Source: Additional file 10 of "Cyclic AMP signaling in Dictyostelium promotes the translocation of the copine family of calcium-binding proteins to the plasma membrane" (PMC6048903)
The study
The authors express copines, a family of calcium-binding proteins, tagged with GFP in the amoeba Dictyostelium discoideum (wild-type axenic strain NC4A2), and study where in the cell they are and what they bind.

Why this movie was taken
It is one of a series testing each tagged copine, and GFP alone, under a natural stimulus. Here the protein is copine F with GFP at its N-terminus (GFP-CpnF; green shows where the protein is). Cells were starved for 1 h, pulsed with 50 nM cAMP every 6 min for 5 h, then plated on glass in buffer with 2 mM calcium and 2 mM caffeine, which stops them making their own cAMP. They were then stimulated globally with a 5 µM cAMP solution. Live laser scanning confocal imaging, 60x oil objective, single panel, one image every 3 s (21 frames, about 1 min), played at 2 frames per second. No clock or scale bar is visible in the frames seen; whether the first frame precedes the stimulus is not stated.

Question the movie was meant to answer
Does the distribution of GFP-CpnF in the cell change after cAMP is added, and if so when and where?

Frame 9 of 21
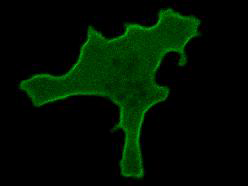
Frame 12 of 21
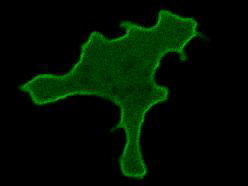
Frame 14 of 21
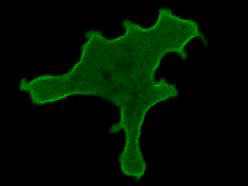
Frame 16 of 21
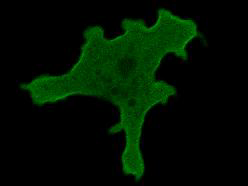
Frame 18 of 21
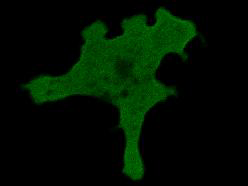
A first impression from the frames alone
New protrusions bulge out beyond the old CpnF rim, which seems to stay behind as a bright line across their base. Seen: the hook and the stubby lobe fill with diffuse GFP-CpnF and have little sharp edge of their own, while a bright band or streak remains at their base, roughly where the cell edge was one or two frames earlier. It happens at more than one site while the rest of the rim is still strong, so general release does not fully explain it. Established: when a bleb forms, membrane detaches from the actin cortex, and the old cortex briefly stays behind as a scar. Inference: if these are blebs, part of the CpnF pool may be held by a cortical or membrane-cortex linking partner and not by lipid alone, because lipid-bound protein should travel out with the membrane. Alternatives: a thin lobe edge sloping through the optical section, folded membrane at the base, or fresh actin-rich membrane lacking the right lipid.

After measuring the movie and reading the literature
Bright line under new bulges: likely mostly geometry
In one amoeba, a bright line of copine F stayed for a few seconds where the old edge was under 2 of 3 bulges, but the bulges were themselves brighter than the cell interior, so at least part of the protein probably moved out with the membrane and a thin bulge beside a thicker body could give the line, though this was not tested directly.

The tests that would decide this (membrane dye, z-stack, F-actin marker) cannot be run here, so the cause is untested. What follows concerns one cell.

After cAMP, GFP-CpnF rises at the edge to about twice cytosol in frames 10-13, and the cell pushes out small bulges. The first reader proposed that the rim stays behind at their base, held by the cortex.

Seen: the line is real at 2 of 3 named sites. At the stubby lobe the edge jumps about 6 pixels between frames 12 and 13 while the ridge stays put (115, then 108). The hook ridge stays while fading from 137 to 115. The left tip has no clear line. The notch streak in frames 14-15 is not a leftover: it rises from 97 to 159 while the rest fades. Saturation is excluded and ghosting is unlikely, although a few vacated pixels in frames 13 and 16 kept half or more of their signal.

The bulges are not at cytosol level. Measured against local cytosol, 8 of 8 bulges made with a strong rim are brighter (1.07-1.73), and 4 of 4 made with little or no rim are dimmer (0.77-0.96). So at least some CpnF probably went out on the bulge membrane. Most cores are tiny; well clear of rim blur only the stubby lobe remains (2 pixels, 1.36), and a looser mask puts the hook at about 1.0.

The test does not generalise cleanly. In GFP-CpnE 4 of 9 regions are brighter and 5 dimmer, several being dim haze; some GFP-CpnA and GFP-CpnB regions exceed 1 without a strong rim. GFP-CpnE has one similar line (frames 10-12) and one large lobe without it (frame 9).

A toy model shows that a thin, fully labelled lobe beside a taller body can make both line and bright lobe, while CpnF held wholly at the old cortex makes lobes too dim. But the blur and shape are assumed. Flat lobes predict a bright outer edge that is not seen; tapered ones predict too weak a line; and holding about a quarter of the protein fits as well. Geometry is therefore favoured (about 55%), not shown, and partial retention stays open (about 20%).

The paper does not discuss bulges. Fig. 3 skips these frames, and latrunculin did not remove CpnF from membrane pellets. The nearest known result is the F-actin scar left by Dictyostelium blebs. What is left as new is only the untested possibility that some copine stays at such a scar.

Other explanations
1. Mixed: a bleb whose membrane carries CpnF while some stays on the old cortex or linkers (about 22%). For: line on the old edge, large edge jump in 3 s, about 25% held fits the toy model as well, CpnE ridge-trough-outer rim 98, 77, 91, Dictyostelium blebs leave an F-actin scar. Against: not required; latrunculin A did not reduce CpnF in membrane pellets, a broken-cell test.
2. Folded or overlapping membrane as the main cause (about 13%). For: the notch newly brightens, 97 to 159. Against: the smooth frame 13 line follows the old contour.
3. All CpnF held at the old cortex, lobe membrane bare (about 4%). For: line position; hook about 1.0 with the looser mask; five CpnE regions below 1. Against: 8 of 8 rim-on lobes above local cytosol in this cell.
4. Partial lack of target lipid on new membrane (about 4%): not separable here; it does not by itself explain a line at the base.
5. Codec ghosting, saturation or scaling (about 2%); the frames 13 and 16 vacated pixels are a small unresolved exception.

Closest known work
Nearest opened: PMC5532237 (passages): Dictyostelium blebs leave the old cortex as an F-actin scar at the former contour (ABD-GFP, under agarose). Same: a bright line at the old edge beneath a bulge. Different: actin probe, confinement, no copine. Left as new: only the untested possibility that part of a copine stays at such a scar.
PMC6679068 (passages): CpnA binds actin filaments and may act at the membrane or cortex; CpnF translocates later. Different: CpnA, no bleb or base line in the passages found.
PMC12699424 (abstract): talin and bleb expansion; no copine.
PMC6375592 and PMC1327671 (titles/openings only).
No paper found describes a copine at a bleb base; only openly licensed papers could be searched.

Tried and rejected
Automatic base/lobe ratio: above 1 even without a rim, and GFP alone has base 1.09 against lobe 0.90, so it is no evidence of retention. Whole-cell cytosol as reference is biased low by dark organelles, so it was replaced by local cytosol. Lobe/cytosol across other copines did not separate cleanly with rim state. Regional means over the old rim were uninformative. Saturation and most ghosting rejected. No speed claimed in µm/s: the movie has no scale bar.

